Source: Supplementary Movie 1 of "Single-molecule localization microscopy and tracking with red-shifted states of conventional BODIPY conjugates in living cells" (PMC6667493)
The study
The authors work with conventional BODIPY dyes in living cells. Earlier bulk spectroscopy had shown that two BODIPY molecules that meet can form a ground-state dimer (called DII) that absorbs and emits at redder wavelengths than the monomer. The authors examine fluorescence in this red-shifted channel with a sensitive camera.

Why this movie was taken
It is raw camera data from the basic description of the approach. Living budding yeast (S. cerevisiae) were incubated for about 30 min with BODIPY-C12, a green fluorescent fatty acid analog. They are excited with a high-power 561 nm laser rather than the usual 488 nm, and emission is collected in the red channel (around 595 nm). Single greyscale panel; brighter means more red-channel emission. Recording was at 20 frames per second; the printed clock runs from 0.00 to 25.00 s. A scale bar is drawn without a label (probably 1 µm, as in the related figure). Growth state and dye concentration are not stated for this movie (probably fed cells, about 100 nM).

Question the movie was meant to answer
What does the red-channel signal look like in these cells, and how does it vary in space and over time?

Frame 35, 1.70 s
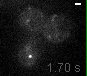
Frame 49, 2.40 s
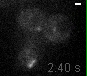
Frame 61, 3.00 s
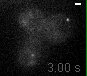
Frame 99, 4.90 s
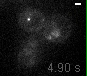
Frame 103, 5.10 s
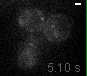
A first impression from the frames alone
The longest steady emitter is too long-lived to belong to the same population as the brief flashes. Frames and notes: a compact emitter lights at 2.50-2.60 s, is dark, returns within about 0.1 µm at similar brightness, then stays on in every exposure from 2.95 to 4.20 s, moves by hundredths of a micrometre, and ends between two exposures. My notes count nearly 190 events, half lasting 0.1 s or less. With one exponential lifetime and a 0.1 s half-time, 1.25-1.3 s is 12 to 13 half-times, so about 0.02 to 0.04 such events would be expected. Inference: at least two kinds of event exist. Most flashes may be passing encounters, while a few pairs may be held, for example in a protein's acyl pocket, ordered plasma membrane or a tethered droplet. A single bleaching rate could not set both lifetimes, so loss of the brief events would be mostly separation or movement. Fifty-millisecond exposures truncate short lifetimes, and linked successive pairs could imitate one long event.

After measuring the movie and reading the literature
The long dye flash is a blinking spot
One unusually long-lasting red spot at the edge of a yeast cell is real, but it blinks off and on at one point, and one such event in about 200 does not show that the cell holds some dye pairs in a separate, longer-lived state.

When two BODIPY molecules meet they are thought to form a redder-emitting pair, and the movie shows such flashes in living yeast. The first reader singled out one spot at the edge of the right-hand cell as too long-lived for a passing encounter.

What cannot be tested comes first. The movie has no unlabelled control, power series or polarisation, and the other movie shows bulk fluorescence. Whether this spot is a dimer, and whether anything holds it, is open.

The spot is real. It lights for three frames, goes dark for six, and returns to within about a tenth of a pixel at the same brightness. But it is not continuously on: at 3.15 s it falls to less than a third of its amplitude and recovers in the next frame. Its longest unbroken run is 21 frames, 1.05 s. It is 1 of 202 compact events to reach that length; 7 reach ten frames. A broader spot lasts longer, but is too wide for one molecule.

'Too long-lived' is half right. One exponential fails for all events. The authors' Fig. 2d also has a heavier tail than its 'exponential' legend implies, by my reading of its points. Yet the failure lies mostly in one- and two-frame flashes. Among events of at least three frames, one lifetime of about four frames nearly suffices and predicts 0.1-0.7 events this long. Some settings still prefer two components, and simple simulations did not reproduce the short excess, so a second population is possible but not shown.

If long events were held pairs, less mobile emitters should last longer. Early mobility did not predict lifetime significantly in 43-67 events, though immobile means were slightly longer. Nothing marks a pocket, membrane domain or droplet tether.

Relighting is suggestive elsewhere. Within half a second, 29 of 202 events were followed by another at the same site. But a truly dark gap was seen in only 14 of 37 such pairs, so much of this may be dim spots crossing threshold. I claim clear blinking for this one spot only. Blinking with broad on-times is known for a single BODIPY dye on glass, and stuck dye is a known source of immobile spots.

The paper already reports immobile emitters, prolonged on-times and the on-time plot, but not two lifetimes or relighting. The residue is modest: on-times in this movie are not one exponential, and this long spot is better read as a blinking tail event than as evidence of held pairs.

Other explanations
1. Held pairs as a separate long-lived class (protein pocket, ordered membrane, tethered droplet), about 0.15. For: residual two-component signal; return to one point. Against: early mobility does not predict lifetime (rho -0.08 to 0.24, all P > 0.1; 43-67 events). The immobile mean is slightly longer in all six settings (6.0-6.7 against 5.1-6.2 frames) and the longest event is immobile, so a small effect is not excluded. Nothing marks a pocket, domain or tether.
2. A dye molecule, photoproduct or impurity stuck to glass or wall, about 0.15, overlapping the best reading. For: immobile and abrupt; hydrophobic dyes stick to glass. Against: no compact events on clear background; the 7 of 444 detections more than 5 px outside the crude mask are one site on the dim edge of the same cell. The paper plots almost no detections at zero dye (control listed), which argues against autofluorescence but not against a stuck dye.
3. Overlapping or successive emitters, about 0.05. Against: constant brightness, width and position; the neighbour at 68.8, 26.2 is 7 px away and resolved.
4. Short class partly made by detection: dim emitters, partial exposures, motion, focus loss. Likely contributes. For: brighter early frames go with longer remaining life (rho 0.17-0.30, P < 0.05 in four of six settings). Against it as the whole cause: a check.

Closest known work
Nearest opened: PMC6667493 (source). Same: on-time distribution, prolonged on-times, mobile and immobile emitters in the same dye and cells. Differs: calls it exponential and does not analyse lifetime by mobility or relighting. What is left as new is only the detail that this one spot blinks in place and that the plotted tail is not one exponential.
PMC10821931 (opened at passages): single rhodamines and the BODIPY dye PM605 on glass have broad lognormal on and off times. Same: heavy-tailed intermittency in one dye without two binding classes. Differs: monomers on glass, 532 nm, no cells.
PMC3774629 (opened at passages): hydrophobic dyes stick to glass as immobile spots. Differs: protein conjugates on mammalian cells.
PMC11666785 (abstract only): uses long-blinking 'fortunate molecules'. Same: long-lasting outliers are familiar in such data. Differs: method paper.
No paper dividing red-shifted BODIPY emitters into brief and held pairs was found in 10 searches of open papers.

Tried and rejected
Saturation, duplicated frames and drift: rejected. Overlapping emitters: disfavoured. Immobile emitters last longer: no significant support. Brightness-stratified fit using maximum amplitude gave one exponential but is biased by event length; replaced by first-two-frame amplitude, where ratios are 0.3-10.0. Position-shuffled recurrence (29 seen, 5 expected) cannot separate hotspots from blinking. The lag curve in a check looked like strong general blinking; the dark-gap check showed much of the shortest-lag part may be threshold flicker, so I narrowed that claim. Returning pairs match in brightness somewhat better than unrelated pairs (median log ratio 0.18-0.21 against 0.30-0.34 at 2-10 frames), but distant pairs at 21-40 frames can match as well. Simulations are a weak control. Fig. 2d was read by eye.

